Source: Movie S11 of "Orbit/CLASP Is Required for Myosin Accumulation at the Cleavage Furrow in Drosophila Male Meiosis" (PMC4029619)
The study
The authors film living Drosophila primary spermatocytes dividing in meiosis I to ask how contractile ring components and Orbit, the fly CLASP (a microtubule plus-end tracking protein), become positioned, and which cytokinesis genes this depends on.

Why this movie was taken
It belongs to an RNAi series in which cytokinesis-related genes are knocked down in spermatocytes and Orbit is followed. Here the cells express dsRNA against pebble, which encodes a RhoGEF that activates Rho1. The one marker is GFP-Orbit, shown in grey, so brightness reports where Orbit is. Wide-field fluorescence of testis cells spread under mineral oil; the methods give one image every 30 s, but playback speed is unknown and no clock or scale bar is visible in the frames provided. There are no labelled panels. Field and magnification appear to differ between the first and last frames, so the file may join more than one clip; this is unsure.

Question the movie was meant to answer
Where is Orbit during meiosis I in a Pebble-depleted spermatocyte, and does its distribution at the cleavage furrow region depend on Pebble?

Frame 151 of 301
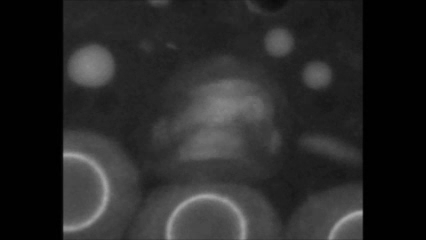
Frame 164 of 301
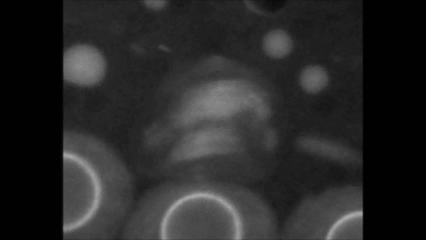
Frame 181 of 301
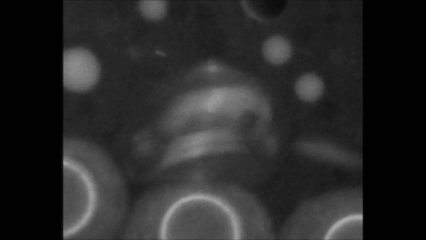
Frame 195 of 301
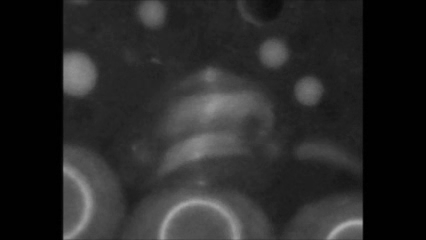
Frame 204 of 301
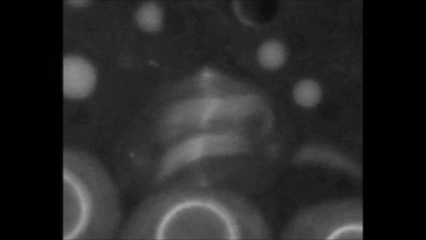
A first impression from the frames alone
The equatorial cortex points outward, with Orbit at the apex, where a furrow should dip inward. Seen: as the spindle elongates, the cell outline rises to a peak facing the equator. A faint Orbit thickening there becomes a bright spot by 181, with faint streaks converging on it from both spindle halves like a tent. The peak then flattens without becoming a notch. Established knowledge: Rho1 activated through Pebble drives inward contraction at this site. Inference: peripheral microtubules stabilised by Orbit may push the cortex outward when contractility is weak, making the peak a sign of unopposed microtubule force. A pre-existing cell shape or flattening under oil could also give it.

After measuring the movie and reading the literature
Intended cleavage site stays pointed, shoulders sink
In one dividing fly sperm-precursor cell short of the cytokinesis activator Pebble, the edge at the intended cleavage site formed a blunt outward point for about five minutes, mainly because the edge beside it sank while the tip stayed nearly in place; the cause was not tested.

The decisive tests are missing: nobody removed microtubules while the point was present, and angles were not measured in controls. The shape is real in one cell; its cause is open.

A fly spermatocyte normally lengthens in anaphase and dips in at the equator. In this Pebble-depleted cell the free edge instead comes to a blunt point for about 5 min (31 distinct images, one per 10 frames). The flank angle is 147-169 degrees to frame 136, 124-129 at 196-226 and about 145 by 246-256. GFP-Orbit appears at the tip by about 177-181, and a weaker spot opposite by 195, which suggests a ring seen in section.

Relative to the neighbour's nuclear envelope, the edge maximum is 143.0 px at frame 156 and 140.2 at 216, while near shoulders fall 4-9 px between 126 and 206. During sharpening, then, the tip stands still or sinks slightly as the edge beside it sinks further. Two measurements cut against a simple version: the apex is 2.8 px higher than at frame 96, and the far left edge rose. The earlier rise was broad.

Counts limit the claim. By eye, 2 of 3 Pebble-depleted cells are pointed: this one and Fig S3B, where tubulin fills points on both sides; movie S5 has none. The one cytochalasin D cell shown is lemon-shaped. But 2 of 4 controls have blunt apices before furrowing, Fig 2C shows no clear point in Rho1 RNAi, and a colchicine-treated cell in Fig 5B looks angular with its microtubules degraded. No clear repeat was found in 5 other movies, 3 of them unscorable or ambiguous. The shape is not shown to be Pebble-specific.

I favour, at 40%, peripheral microtubule bundles propping the equator while contraction is weak or late. A normal stage, prolonged or simply visible, is next at 30%. Active push remains possible at 15%: a push balanced by inward pull would look like a prop. Neighbour contact is not fully excluded.

The paper prints the shape in Fig 7F, and similar shapes in Figs S3B and 6A, but the passages I found do not discuss it. The source is the only paper opened; five searches showed abstract openings only. What is new is a measured outline in one cell and an untested idea. A useful test would compare angle and apex height in controls and Pebble-depleted cells, then remove microtubules: collapse supports a prop or push, persistence refutes both.

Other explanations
(1) Normal pre-furrow stage, prolonged or simply visible: for, blunt apices in 2 of 4 controls; against, Fig S3A control is rounder and indents by 10'. Matched angles missing. About 0.3; it overlaps the main account.
(2) Active outward push by microtubules, the first reader's idea: for, tubulin-filled points and a 2.8 px apex gain over frame 96; against, no advance from 156 to 216 and the earlier rise was broad. A push balanced by inward pull cannot be separated from propping. About 0.15.
(3) Neighbour contact, debris or flattening under oil: for, the cell rests on a neighbour, Fig 7E (pav RNAi) is pointed between neighbours, and the colchicine cell is angular; against, this apex is on the free side, coincides with the Orbit site, and Fig S3B is two-sided. About 0.12.
(4) Outline artefact from spot glow, drift or focus: against, the point precedes the bright spot and heights use a well-fitted ring. About 0.03.

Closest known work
PMC4029619, the source, is the nearest and the only paper opened (passages and figures). Same: this cell and the same shape are printed in Fig 7F, and similar shapes in Figs S3B and 6A. Left as new: only the measurement of angle and apex height over time in one cell, and the prop idea, which is untested. Abstract openings only, not opened: PMC4631508 (exocyst, anaphase elongation and furrow progress in fly spermatocytes; no outward point mentioned); PMC8490981 (actomyosin lost from poles without a ring; different cells); PMC3325936 (anillin-Ect2 and cortical central spindle microtubules in human cells); PMC8870657 (review of fly male meiosis). Absence in print is therefore weakly tested.

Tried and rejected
Background+6 and +8 thresholds leaked into debris from 136-146, so +10 was used. Column-wise ring position was replaced by a circle fit. S6 close-up was cropped off-centre. The Pav RNAi movie request failed. Pebble-specificity was dropped because points are absent in 1 of 3 Pebble-depleted cells and blunt apices occur in 2 of 4 controls. 'Apex never rises' was narrowed to frames 156-216 because it stands above frame 96.

